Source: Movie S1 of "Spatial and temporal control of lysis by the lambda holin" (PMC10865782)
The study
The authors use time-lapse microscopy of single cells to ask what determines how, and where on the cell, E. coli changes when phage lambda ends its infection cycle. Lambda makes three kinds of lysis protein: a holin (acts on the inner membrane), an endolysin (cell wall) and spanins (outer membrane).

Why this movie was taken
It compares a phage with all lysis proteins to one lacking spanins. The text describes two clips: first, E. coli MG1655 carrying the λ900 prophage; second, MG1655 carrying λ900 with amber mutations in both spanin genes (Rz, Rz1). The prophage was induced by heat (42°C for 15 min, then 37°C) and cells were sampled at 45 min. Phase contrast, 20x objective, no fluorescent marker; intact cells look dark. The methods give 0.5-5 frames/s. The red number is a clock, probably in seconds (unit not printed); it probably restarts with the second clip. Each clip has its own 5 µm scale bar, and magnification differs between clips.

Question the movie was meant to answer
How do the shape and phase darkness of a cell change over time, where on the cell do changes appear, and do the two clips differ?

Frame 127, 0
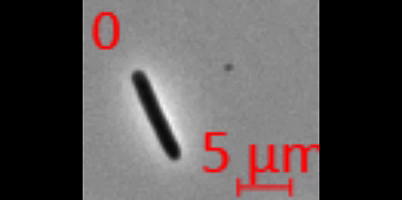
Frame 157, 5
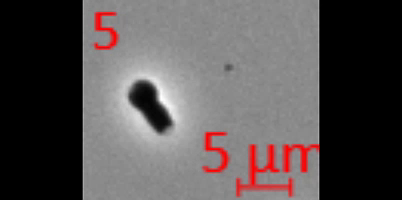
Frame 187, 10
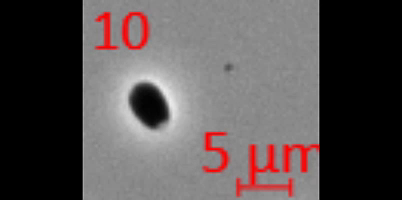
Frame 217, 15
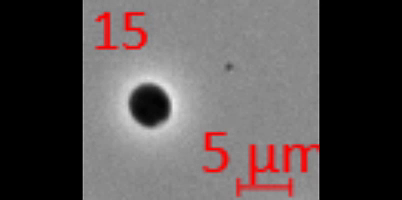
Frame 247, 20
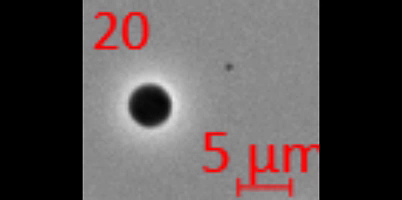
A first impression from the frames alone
Rounding occurs first at nearly constant area, then surface area appears to grow well beyond bilayer stretch. Seen: a rod of about 9 µm becomes a bulb plus tube (clock 5), an oval (10) and a sphere about 4.1 µm wide (20). Assuming circular cross-sections, the estimated surface barely changes up to clock 5, then rises by at least a quarter by clock 20, while volume rises roughly 2.5- to 3-fold. Established: bilayers stretch only a few percent before rupture. Inference: the outer membrane may draw on a reserve such as folds, lost crenation or added inner-membrane lipid, and the outer membrane bounding the sphere may differ from the normal one. Rod width is blurred and haloed and the cell may be flattened, so the area gain is only moderately secure.

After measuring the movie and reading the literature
Rounding phage-infected cell seems to gain surface
When a bacterium whose wall is digested by a phage turns from rod to ball, its outline suggests about a quarter to a third more surface in this one film, but cell height was never measured and another cell of the same kind shows no gain, so extra membrane is possible but not shown.

What cannot be shown comes first: a real membrane gain needs cell height and membrane labels, and this film has neither.

A lambda-infected E. coli cell without spanins loses its wall but keeps its outer membrane, and turns from rod to ball. The first reader estimated that its surface is constant at first and then grows beyond what a bilayer can stretch. The clip shows one cell in five real images. Treated as a solid of revolution at a threshold fixed on the rod, surface relative to the rod is 1.01, 1.13, 1.26 and 1.32 at clocks 5, 10, 15 and 20, and volume 1.5, 2.2, 2.7 and 2.9. Other thresholds give a final area ratio of 1.23-1.48; the steepest edge gives 1.19. The method recovers synthetic shapes to 1-2%. The pattern is in the outline, but the sphere is about 3.6 µm wide, not 4.1.

Blur of the rod alone would need a rod about 1.9 µm wide. A phase-contrast simulation mostly understates the sphere (0.55-1.08 of true; a check, truncated). Flattening remains open: an oblate 2.2 µm high or a puck 1.8 µm high would remove the gain, and the 1.5 µL drop may leave a gap of 1.3-4.6 µm depending on an unstated coverslip.

Does it repeat? Of two further spanin-mutant cells, one (Movie S4, with EDTA) gives 1.13-1.27, staying at 0.99-1.08 up to the first oval; the other (Movie S8, no EDTA) gives 0.96-1.10, or 0.91 by steepest edge, while volume about doubles. So 2 of 3 cells gain more than 10% at every threshold. In S8 the dip coincides with a pale polar cap outside the dark outline; a smaller notch appears in S1 at clocks 5-15. Part of the 'constant, then growing' timing may be omitted envelope; that is inference, since the cap was not measured. Two secreted-endolysin cells give 1.14 and 1.19 at half maximum, but they do not become full spheres.

The volume rise is ordinary, since a rod rounding at constant area must gain volume. The paper shows the shape series in Fig 2B and states that the outer membrane is intact, without area or volume. The nearest opened model, for drug-induced bulging, assumes fixed membrane areas and about 10% yield strain. A true 20-30% gain would need a reserve, but reserve, folds and added inner-membrane lipid are all untested. Observation partly confirmed; interpretation undecided.

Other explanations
1. Flattening alone (about 25%). The same outline has the rod's area if the cell is an oblate 2.2 µm high or a squeezed puck about 1.8 µm high. For: 1.5 µL under a coverslip gives a gap of 4.6 µm (18x18 mm), 3.1 µm (22x22) or 1.3 µm (24x50); the size is not stated. Against: nothing decisive; a round, dark outline does not exclude it, and an 18x18 coverslip would leave room for the sphere. 
2. Real expansion of 20% or more from a membrane reserve (about 25%, overlaps the mixed reading). For: S1 1.23-1.48 by threshold; S4 1.13-1.27; S2 lower cell 1.14-1.26. Against: S8 0.96-1.10 and 0.91; S1 1.19 and S4 1.13 by steepest edge; S4 had EDTA, which alters the outer membrane. 
3. Inner-membrane lipid joining the outer boundary (about 5%). Untested; the spanins, reported as fusogenic, are absent, which speaks against it. 
4. Rod width misread through blur: can reduce the gain (1.23 at +0.1 µm, 1.16 at +0.2 µm) but not remove it alone. 
5. Repeated frames: limit timing only.

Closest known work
Nearest opened: PMC10865782 (source): same cells and shape change; no area or volume estimate found in what was read. PMC8372035 (opened at passages): model and single-cell data for beta-lactam bulging in E. coli; membranes fluid with fixed reference areas, a membrane-to-wall reference area ratio, yield strain about 10%, a roughly 40% volume change possible in about 1 s by water flow. Same: seconds-scale swelling after wall failure, limited by membrane area. Differs: local bulges after a drug, no holin holes, no whole-cell rounding. Not opened, abstracts only: PMC7991099 (E. coli walled to wall-less conversion), PMC4401780 (Vibrio cholerae spheres). Left as new: only an unverified area estimate for phage-rounded cells; searches of open PMC titles and abstracts returned no such measurement, which is not proof of absence.

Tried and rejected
First phase-contrast simulation had the wrong sign (bright cells) and was discarded; the corrected one is a thin-object model with assumed ring and index, and its printout was cut. Steepest-gradient edges lie near the background level and widen the rod; kept as an extreme, and they lower the gain in all three spanin-mutant cells (1.19, 1.13, 0.91). S2 upper cell at the 0.65 threshold (1.01) merges with its neighbour at the start and is unreliable. S8 at 0.65, frame 196, jumps to 1.07 between 0.93 and 0.96, a slicing artefact of a near-round shape. The polar cap area was not measured. Repeated frames as a cause of the rise were rejected.

